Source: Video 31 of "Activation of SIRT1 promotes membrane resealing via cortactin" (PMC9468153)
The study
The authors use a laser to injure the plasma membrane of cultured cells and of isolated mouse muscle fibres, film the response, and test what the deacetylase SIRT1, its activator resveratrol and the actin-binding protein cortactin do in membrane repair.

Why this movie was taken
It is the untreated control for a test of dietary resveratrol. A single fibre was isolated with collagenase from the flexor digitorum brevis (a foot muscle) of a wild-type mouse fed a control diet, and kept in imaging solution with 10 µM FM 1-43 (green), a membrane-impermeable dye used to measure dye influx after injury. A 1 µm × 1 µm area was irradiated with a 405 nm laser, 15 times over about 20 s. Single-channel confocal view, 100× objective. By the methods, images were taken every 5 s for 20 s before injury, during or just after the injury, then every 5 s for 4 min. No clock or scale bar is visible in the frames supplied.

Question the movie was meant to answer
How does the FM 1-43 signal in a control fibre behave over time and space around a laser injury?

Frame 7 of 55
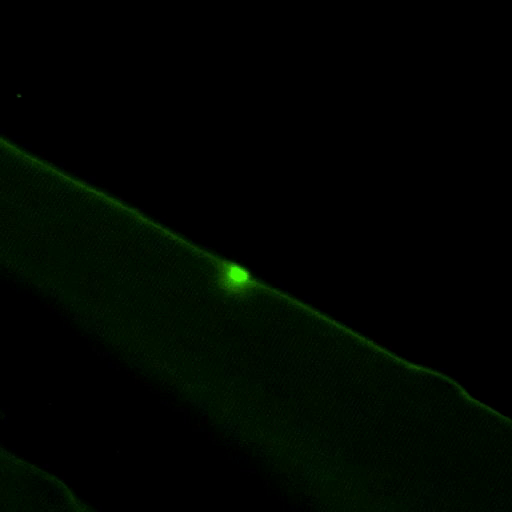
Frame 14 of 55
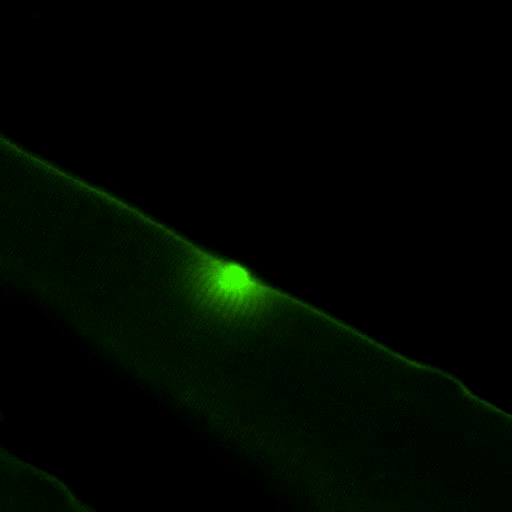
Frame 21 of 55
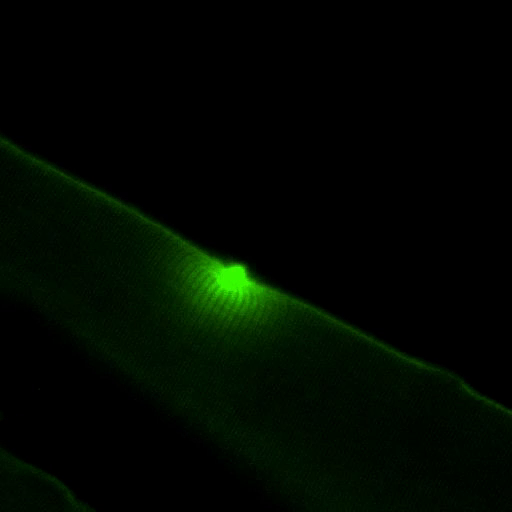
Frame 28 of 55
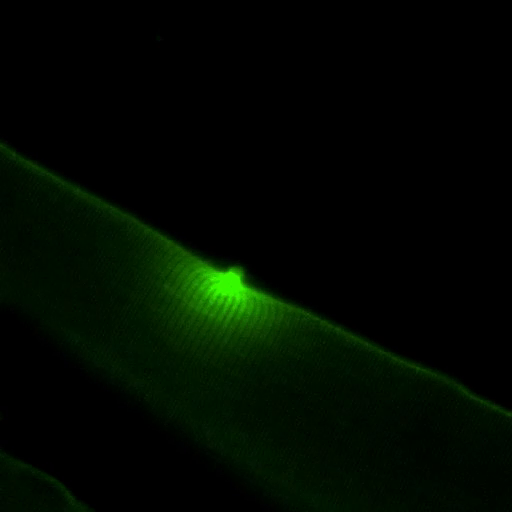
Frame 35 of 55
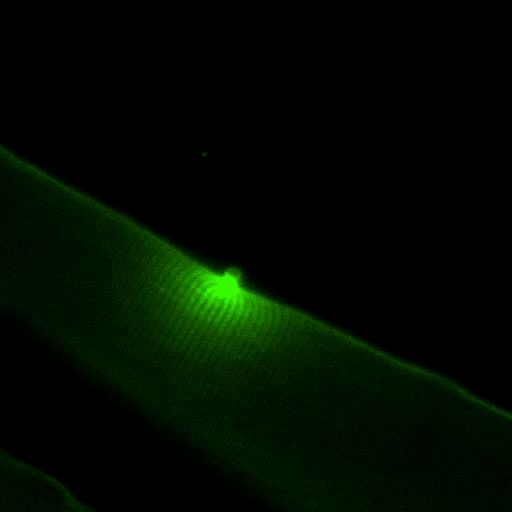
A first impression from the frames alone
Dye gain in a control fibre is nearly linear, without a plateau, while the halo front slows. Seen: a saturated spot appears within one frame. The halo then brightens and spreads to the last frame, with total signal rising almost linearly according to the notes and a late slowing too small to call a plateau. Known: in laser-wound assays a plateau is usually read as resealing. Inference: a steady gain with a decelerating front is what a roughly constant source feeding a diffusing and binding dye would give, so a small leak may persist although the fibre is an untreated control. Alternatively, the wound seals and a heavily loaded core, hidden by display saturation, feeds the interior. The FM signal would then report redistribution as well as repair.

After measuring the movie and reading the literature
Wounded muscle fibre keeps gaining dye throughout
After a laser wound, this untreated mouse muscle fibre gained dye at a nearly constant rate for the four minutes filmed, as the paper's own group graphs also show; a wound that stays leaky would explain it, but no test here shows directly that the wound was open.

What cannot be shown comes first. No second dye, washout, calcium-free fibre or raw data accompany these movies, so whether the wound is open was not tested directly.

A fibre that seals its membrane should stop taking up FM 1-43. This control fibre does not: its total signal rises almost straight to the last frame (R2 0.9996), with about 17% late slowing and no plateau. The absence of a plateau repeats in 2 of 2 fibres; straightness in 1 of 2, since the resveratrol-diet fibre of Video 32 accelerates. The slowing halo front is clean only in Video 32; here fibre movement spoils late positions.

The line is a sum. Within 100 pixels of the wound gain decelerates, farther away it accelerates, in both fibres. Movement probably contributes to the remote part. Near the wound the fibres slow nearly as much as the 4 cultured-cell movies opened, so a straight total is not proof of constant leak.

Three results favour a lasting source. In Video 32, the one unsaturated fibre, the core loses about 3 thousand counts while the 30-100 pixel annulus gains 595 thousand, so the visible core does not supply the halo. Sector rings from 16 to 96 pixels still rise late in 2 of 2 fibres, and diffusion fits with a source that switches off are worse the earlier it stops. Against it: deceleration near the wound, a falling core mean and flat innermost rings in Video 32, a ring at 28 pixels that falls for ten frames in this movie, and a 3D model that fits poorly. A weakening source was not fitted. Partial resealing and an out-of-plane reservoir therefore remain. I put a lasting supply at or near the wound at about 60%.

The paper plots the behaviour: Fig. 7c-e has near-straight mean curves to 280 s in all fibre groups, whereas C2C12 curves in Fig. 1 bend. Its text reads lower influx as promoted resealing and does not mention the missing plateau. Elsewhere a plateau is the criterion of repair (PMC7432481), and wild-type FDB fibres are said to halt dye entry (PMC3362551). The larger dose here, 15 irradiations over 20 s, may explain the difference; that is inference.

The finding is real and already in the source figure. What is left is a small caution, from two fibres: whole-fibre totals mix a near and a remote signal, and may report size of leak more than time to reseal.

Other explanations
(1) Wound seals and stored dye redistributes: excluded only for the visible core, 1 of 1 unsaturated fibre; a reservoir above or below the plane, or self-quenched dye brightening as it spreads, is untested. About 18%. (2) Partial or slow resealing with a shrinking leak: compatible with the near-wound deceleration and the 17% late slowing; not fitted, not separable here, and overlaps the best explanation. (3) Contraction or focus change as the main cause: movement is real and far interior rises 10.8 -> 18.5, so it probably helps straighten the total; but near rings rise before movement starts and the neighbour is nearly steady. About 12%. (4) Dye uptake without injury: neighbour varies by 1.8 counts of ~12 while the injured fibre's signal nearly triples; about 4%. (5) Display gamma: the paper's measured curves are equally straight; about 3%. Remaining few percent: other causes.

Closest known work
Nearest: PMC9468153 (source, opened): the same straight rise is plotted as group means in Fig. 7c-e. Left as new: only the near/far split of the signal, the front measurement and the core-halo budget, from 2 fibres. Others, passages opened, figures not seen: PMC7432481: plateau means repair, unabated increase means failure (cells and biceps fibres). PMC3362551: WT FDB fibres rapidly halt dye entry. PMC4992861: healthy FDB fibres show minimal influx, burn-injured fibres fill. PMC4678367: WT biceps fibres repair after a 10 ms pulse with calcium and fail without. PMC6594621 (same group): C2C12 assay with 5 irradiations, not 15. PMC6320626: FDB fibres largely exclude PI added 5 min after needle injury, with calcium. PMC3776555: abstract-level, caveolar repair of muscle fibres. Six searches showed no title or opening describing a near/far split; that is a limited search.

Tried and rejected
Core depletion in the main movie (saturated). Late +5 and +10 fronts in the main movie (jumps from motion). Linear total as proof of constant flux (it is a sum, partly movement). Late/early slope as a way to tell fibres from cultured cells near the wound (ranges touch). 3D point source (worse than 2D at every duration tested). Micrometre diffusion coefficient (no scale checked). Claim withdrawn: that Video 32's rate is flat; it rises nearly threefold. Claim withdrawn: that saturated area only grows; it dips after frame 21.

